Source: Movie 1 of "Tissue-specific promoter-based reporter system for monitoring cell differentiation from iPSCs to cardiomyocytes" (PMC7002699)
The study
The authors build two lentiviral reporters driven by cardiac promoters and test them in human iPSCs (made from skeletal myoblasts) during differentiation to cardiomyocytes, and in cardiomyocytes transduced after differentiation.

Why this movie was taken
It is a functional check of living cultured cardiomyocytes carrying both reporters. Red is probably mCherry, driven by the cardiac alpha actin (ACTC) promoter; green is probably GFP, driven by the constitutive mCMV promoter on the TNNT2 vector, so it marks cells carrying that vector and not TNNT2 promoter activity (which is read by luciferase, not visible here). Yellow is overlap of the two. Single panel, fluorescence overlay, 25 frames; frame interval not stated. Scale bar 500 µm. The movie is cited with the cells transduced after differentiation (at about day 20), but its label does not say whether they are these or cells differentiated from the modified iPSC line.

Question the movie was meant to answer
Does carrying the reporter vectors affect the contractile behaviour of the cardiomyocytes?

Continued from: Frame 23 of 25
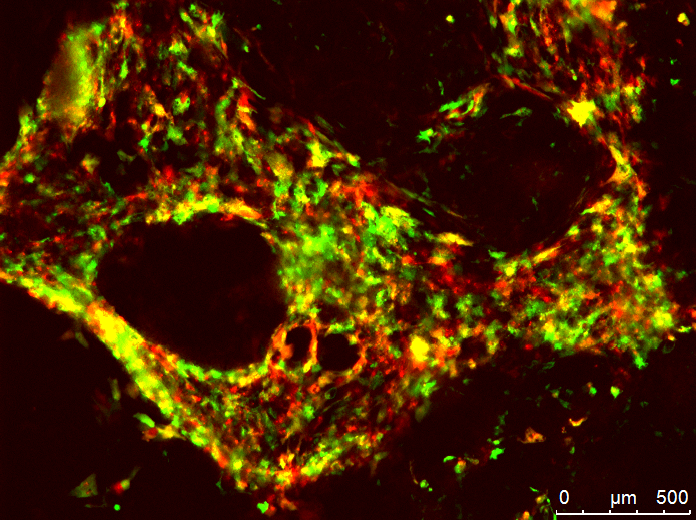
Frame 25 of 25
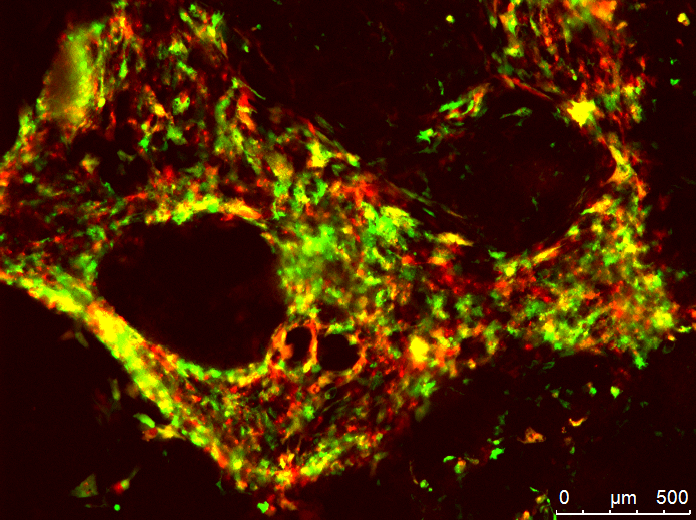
The cardiomyocyte network ends the movie still beating. After an almost fully relaxed frame, the GFP signal catches the thick cord contracted again, its middle displaced about 3 µm, its outer end about 4 µm and the rim of the largest gap more than 3 µm, with the upper sheet drawn about 5 µm outward. The bridge is relaxed and lies about 1 µm further from the dense tissue, as if slightly stretched. The mCherry signal shows the network at rest.

Reporter-bearing tissue has therefore pulled and recoiled repeatedly, with the bridge and cord at different phases, and shows no fading of the movement. Cells carrying both vectors move with their neighbours, so the vectors do not abolish contraction. The reporter signals stay steady, as accumulated proteins should.

The frames do not show whether rate, strength or synchrony is altered. Different frames, and the two signals within a frame, sample different phases, so beats cannot be counted or timed. That comparison needs matched untransduced cardiomyocytes recorded at a known, faster rate.

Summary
Human iPSC-derived cardiomyocytes form a connected network of sheets and thick cords around several gaps, and this network beats. It is still in frames 1 to 4. From frame 5 the bridge of tissue beside the larger open gap is repeatedly drawn 6-9 µm toward the dense region beyond it and recoils, a shortening of up to about 1.5% over 0.6 mm, while isolated cells outside move by less than 1 µm. At least three such pulls are caught in the GFP signal, in frame 6, frames 10 to 12 and frames 20 to 21, with relaxed images between. The thick cord, the rim of the largest gap and the upper sheet contract at a different phase, most clearly in frames 9, 13, 14, 18, 19 and 25, when the bridge is relaxed. The mCherry and GFP signals in one frame often show different phases, even in cells carrying both, so they were probably recorded one after the other. Successive frames also seem to sample different beats, so neither a rate nor a strict order of events can be read. Both reporter signals stay steady, as expected of accumulated proteins. The motion fits cycles of calcium-activated shortening and relaxation in mechanically joined cells, although calcium and voltage are not reported.

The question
The movie shows that cardiomyocyte tissue carrying both reporters contracts and relaxes repeatedly, in a recurring regional pattern and without fading by frame 25. The vectors therefore do not abolish beating. The movie does not show whether they change its rate, strength or synchrony, because there is no untransduced comparison and the frame interval is unknown. The movement is small and nearer that reported for attached sheets than for detached, net-shaped tissue [PMC5940117], so attachment to the dish probably limits it. A fair test would need matched untransduced cardiomyocytes, faster recording with known timing, and measurements of beat rate, force and calcium.

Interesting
First, the bridge and the cord contract out of phase: each can be displaced while the other rests. Confidence in the difference is high, but in its cause low. Excitation may reach the cord later, or uneven force and attachment may let strong regions stretch weak ones, as reported for monolayers on rigid dishes [PMC9299844]. Fast voltage and calcium mapping, and the same tissue on a soft gel, could separate these.

Second, the resting shape changes: after the first contractions, tissue around the bridge settles 2-3 µm from its opening position, more than isolated cells do. Creep of junctions and matrix, altered resting tone or a small focus change could explain it. Confidence is moderate. Blebbistatin, and beads fixed to the dish, would help.

Third, cells around the two small gaps show strong mCherry with comparatively little vector-marker GFP, while isolated cells outside the network are mixed, some mainly mCherry and some mainly GFP. Margin tension might raise ACTC promoter activity, or cells might lack one vector or have silenced mCMV. The pattern is fairly clear but display scaling limits comparison of the two signals. Vector copy number in sorted cells, ACTC1 RNA in situ and troponin T staining would test these ideas.

